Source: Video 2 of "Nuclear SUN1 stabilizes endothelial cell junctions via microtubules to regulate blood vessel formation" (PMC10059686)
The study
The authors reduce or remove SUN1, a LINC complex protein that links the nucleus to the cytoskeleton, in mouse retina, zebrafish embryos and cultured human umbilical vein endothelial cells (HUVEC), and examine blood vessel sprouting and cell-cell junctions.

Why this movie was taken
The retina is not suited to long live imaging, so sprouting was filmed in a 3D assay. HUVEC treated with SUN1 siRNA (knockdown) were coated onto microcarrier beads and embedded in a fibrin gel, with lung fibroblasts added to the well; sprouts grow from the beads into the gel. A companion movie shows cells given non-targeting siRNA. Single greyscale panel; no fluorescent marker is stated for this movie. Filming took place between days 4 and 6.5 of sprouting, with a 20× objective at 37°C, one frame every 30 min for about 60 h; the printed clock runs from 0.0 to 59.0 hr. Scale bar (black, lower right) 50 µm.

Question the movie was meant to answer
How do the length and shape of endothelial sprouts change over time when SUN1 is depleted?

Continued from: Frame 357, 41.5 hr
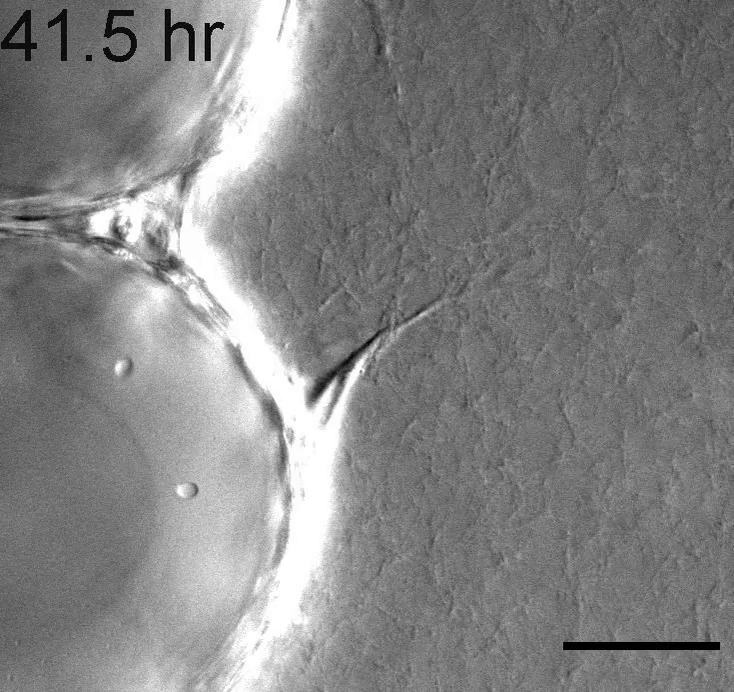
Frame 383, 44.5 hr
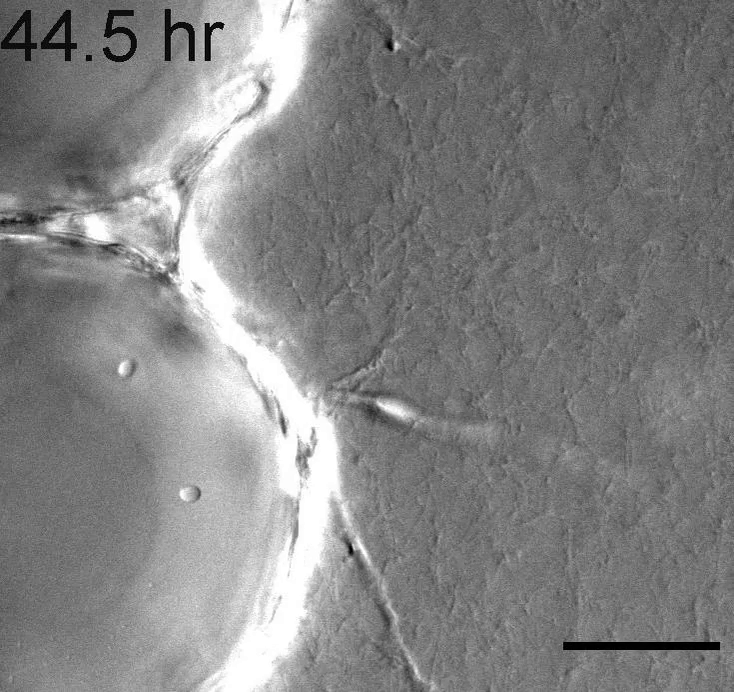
The original sprout finally gives way and protrusion restarts in a new direction. Its tip drops to about 50 µm from the bead by 42.0 hr, its column shrinks to a roughly 20 µm stub by 43.0 hr, and by 43.5 hr only streaks and fine granules mark its path, probably aligned fibrin with some cell remnants. Attachment at the base therefore did not preserve the sprout; contraction probably pulled its remaining cell material back onto the bead.

From almost the same base, a process at a different angle is faintly visible at 43.0 hr, while the stub is still there, and reaches at least 55 µm by 44.5 hr. A refractile swelling within it may be a cell body entering, although its farther end is out of focus. The overlap in time means the new arm did not wait for the old one to finish retracting; one cell could be shifting its effort, or a neighbour taking over.

Lower on the bead, a thin process over 50 µm long appears between 43.5 and 44.0 hr, then extends out of view. Such sudden appearance suggests arrival into focus, perhaps of a fibroblast. Beyond the upper bead, another process lengthens until 43.0 hr, then retracts within half an hour.

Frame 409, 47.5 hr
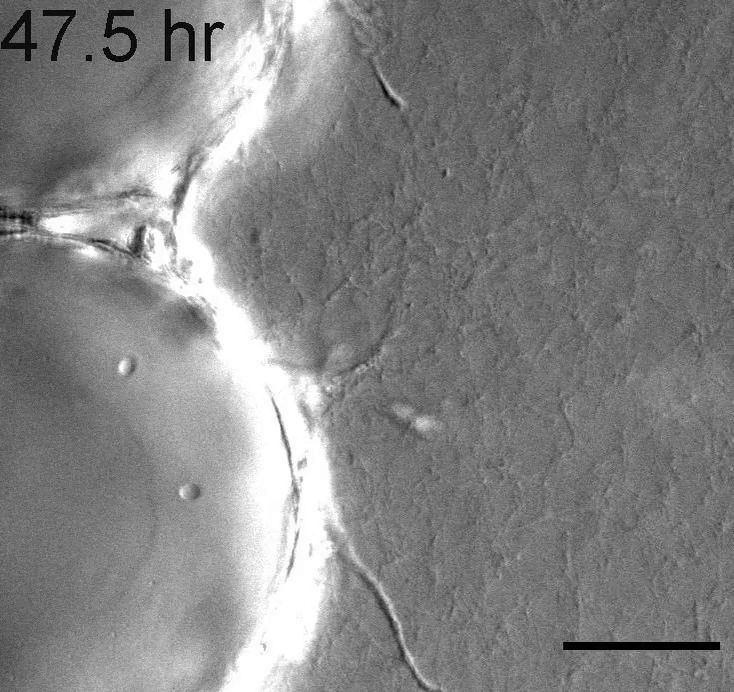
The redirected sprout fails within hours, so changing direction gave it no more stability than the first path. Its body reaches about 70 µm from the bead by 45.0 hr, out of focus and with no visible link. A thin strand to the base appears between 46.0 and 47.0 hr, so the gap was probably focal. The cell material then contracts, leaving by 47.5 hr a compact body about 16 µm long, some 38 µm out and again apparently unconnected. Poor fibrin grip would explain the recoil; breakage remains possible.

Beyond the upper bead, a process lengthens until 46.0 hr, loses about 20 µm in half an hour, partly regrows, then shortens again. The lower process, by contrast, persists throughout and appears continuous with the bead, making an endothelial sprout more plausible than my fibroblast suggestion.

Between the beads, a granular body appears at 45.5 hr and resolves into two about 13 µm apart by 46.0 hr, possibly cytokinesis. Irregular outlines and later merging leave fragmentation or overlap open.

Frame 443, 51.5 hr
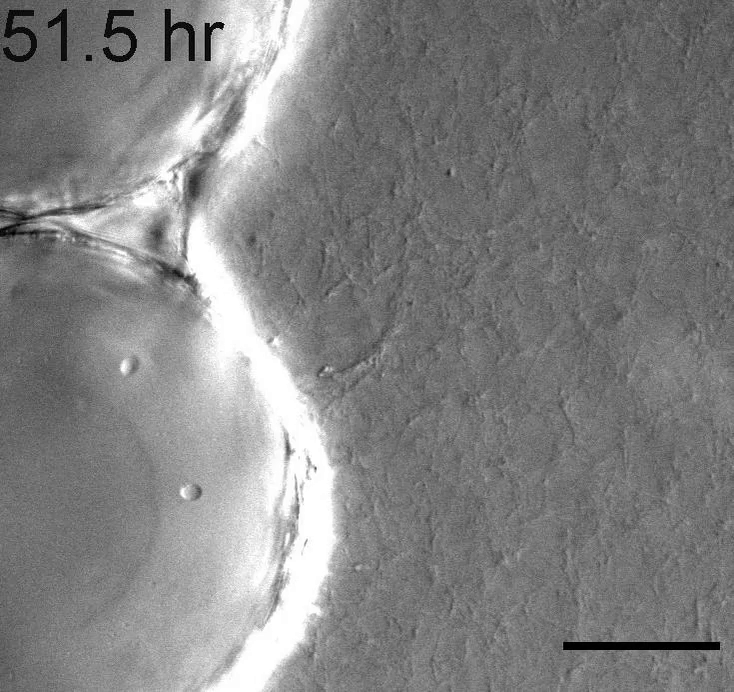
The endothelial cells lose every remaining sprout in view, ending this interval as a nearly smooth coat on the beads. The redirected cell's detached-looking body and the process beyond the upper bead both vanish between 47.5 and 48.0 hr, by retraction or by leaving focus. A refractile knob marks the old base from 48.5 hr, and at 49.5 hr a faint, out-of-focus process briefly follows the redirected path again before disappearing by 50.0 hr. That base was thus still probing, or part of the cell had remained below focus.

The lower process seemed the durable exception, but it goes between 49.5 and 50.0 hr. A short, straight spike then lies against the bead, its tip near the lost process's path, and is gone by 50.5 hr, when a small granule sits in the gel near where it ended. Fast recoil after its fibrin adhesions failed would look like this, perhaps tearing off a fragment. Granules also remain on the streaks at the old base.

Between the beads, the cells keep their mutual attachments: granular material clears and a taut edge spans the cleft by 51.5 hr. Bead and cell-cell anchorage thus outlasts grip on the gel here, though the SUN1 link still needs the control.

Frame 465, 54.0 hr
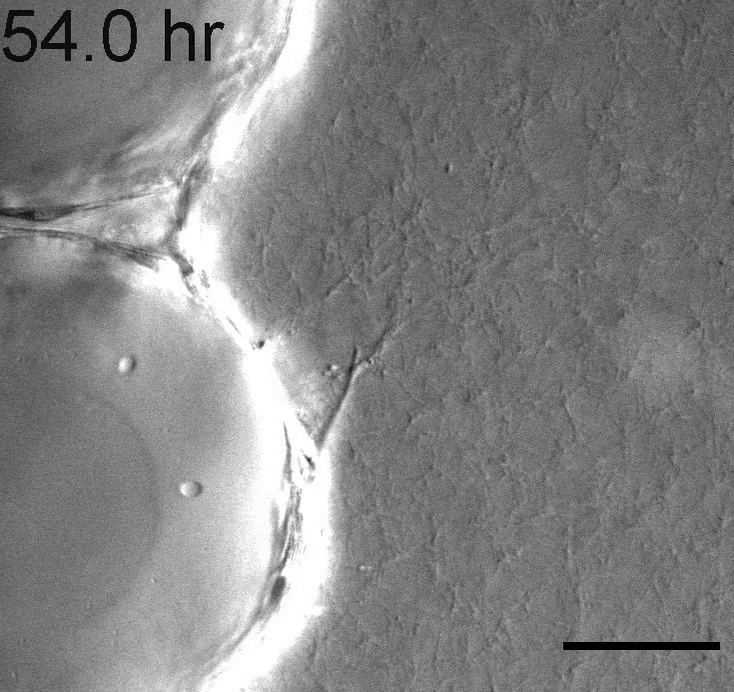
The endothelial coat starts a new sprout after its bare interval, so sprout initiation survives even though earlier sprouts did not. A thin process leaves the lower bead by 53.0 hr, roughly 15 µm along from the old base, and its distinct part lengthens from about 16 to 33 µm by 54.0 hr. That steady advance fits actin-driven protrusion. It meets the old fibrin streaks near the persistent granules and appears to fork there, one arm following the streak; the streak's sharper, straighter look could mean the process runs along it or pulls on it. No cell body has entered, although pale material in the angle at its base may be a thin lamella, so this is still probing.

In the cleft, the taut edge draws inward and shortens by about a quarter, while a dark body shifts against the lower bead and fades. Contractile, still-attached cells would do this, though a focus change could contribute.

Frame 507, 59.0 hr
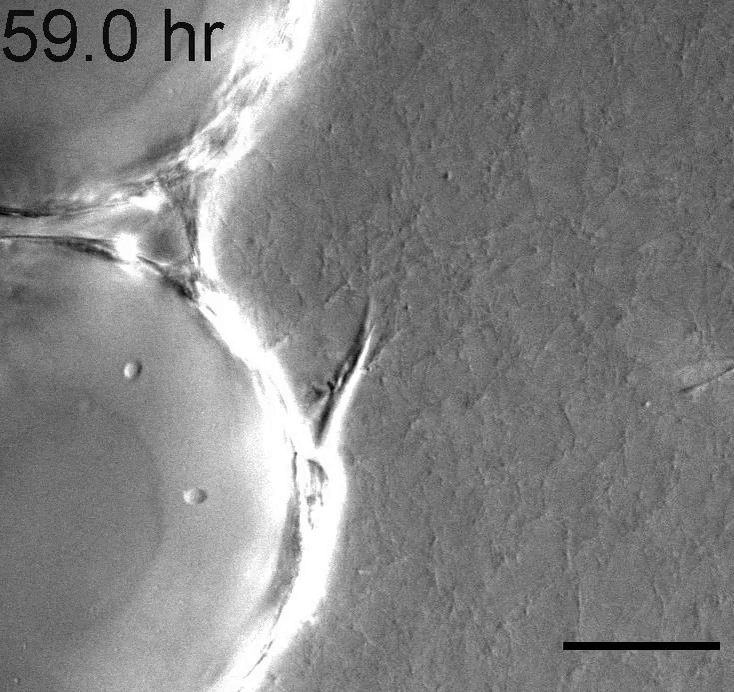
The endothelial cells turn the new process into a thicker sprout, but it stops lengthening. Its distinct part reaches roughly 45 to 50 µm by 55.5 hr, then stays within about that range apart from a slight shortening at 58.0 hr. From 56.5 hr its base broadens into a wedge, and by 59.0 hr it has two strong edges, so cytoplasm, perhaps part of a cell body, is probably entering behind the tip. The granules now lie against its flank, closer to the bead, possibly dragged by the cell or by the fibrin it pulls.

In the cleft, the endothelial edge stays joined to both beads but lengthens again as its lower attachment shifts outward, so its earlier shortening was not sustained contraction. A slender process enters from the far edge of the field at 57.0 hr and has partly withdrawn by 59.0 hr, perhaps a fibroblast.

Filming ends with a sprout about a third of the starting reach. Repeated initiation with poor retention fits unstable sprouting after SUN1 depletion, but one field cannot establish the cause.

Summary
SUN1-depleted HUVEC on beads act as a surrogate parent vessel. Their sprouts lengthen only if tip cells keep their grip on fibrin, followers stay joined and the base holds against contraction. At 0.0 hr one slender, few-celled sprout reached near 150 µm. Its leading cell probably divided by 2.0 hr; the front daughter then lost visible contact and rejoined by 11.0 hr. Cycles of protrusion and retreat left about 90 µm at 16.5 hr, then a collapse from about 85 to 50 µm between 20.0 and 22.0 hr. The remaining stump, containing a vesicle-filled body that slid back onto the bead by 34.0 hr, probed repeatedly and was briefly broadened by a neighbour (34.0 to 39.0 hr). It was gone by 43.5 hr. A redirected sprout was lost by 48.0 hr, apart from a faint reappearance at 49.5 hr, and a longer, lower process by 50.0 hr. After a nearly bare interval, a new sprout emerged by 53.0 hr and stalled near 50 µm. Tip adhesion yielding to actomyosin tension is my inferred cause; neither was measured.

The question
In this movie, the SUN1-depleted sprout shortens overall, with repeated small gains that are not kept. Its shape changes from a thin strand with a distant leading cell (0.0 hr), to a blunt column (16.5 hr), to a compact spindle (27.5 hr). Redirected and lower processes (44.5 hr) are also lost, and a short two-edged sprout remains at 59.0 hr. No lumen or lasting branch was evident.

The companion control differs clearly. Its farthest reach grows from about 60 to 170 µm, with no setback beyond about 20 µm; two sprouts join and thicken from about 36 hr, and a clear, lumen-like space lies between smooth borders by about 47 hr. Control tips also retract, by up to about 15 µm in half an hour, so retraction alone is not the difference; keeping the gains is. This answers the descriptive question for one field of each. It cannot show that SUN1 loss is the cause without replicate beads and confirmed knockdown, and some sprouts leave focus.

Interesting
1. Streaks persist in the gel after the sprout withdraws, and later processes follow or meet them (24.5, 54.0 hr). Gel texture along the old path lies some 20 to 35 degrees off its direction elsewhere, toward the sprout axis, and swings partly back after the sprout is lost at 43.5 hr. Cells may therefore hold some alignment by pulling, and leave some behind; beaded parts could be cell remnants. I am fairly sure of the alignment and unsure of guidance. Fluorescent fibrin with labelled cells would test this.

2. Single gains and losses both happen within half an hour, but losses are more frequent and larger (up to about 23 µm against about 13 µm through 43 hr), while bead and cell-cell attachments in the cleft persist. Poor grip or excess pull could each do this. Other work points both ways: in HeLa cells SUN1 depletion weakened focal adhesion maturation and traction, although that paper cites raised active RhoA in another study of the same cells and stronger traction in nesprin-1-depleted endothelial cells (PMC9157646). I am fairly sure of the pattern and unsure of the mechanism. Traction microscopy, paxillin and VE-cadherin imaging, and mild myosin inhibition would separate them, with control cells alongside.

3. The first loss of reach followed a probable division of the leading cell (1.0 to 4.5 hr). Mitosis may expose weak re-adhesion when SUN1 is low. My confidence is low, from one event. H2B and junction reporters could compare daughter re-spreading across many control and knockdown divisions.

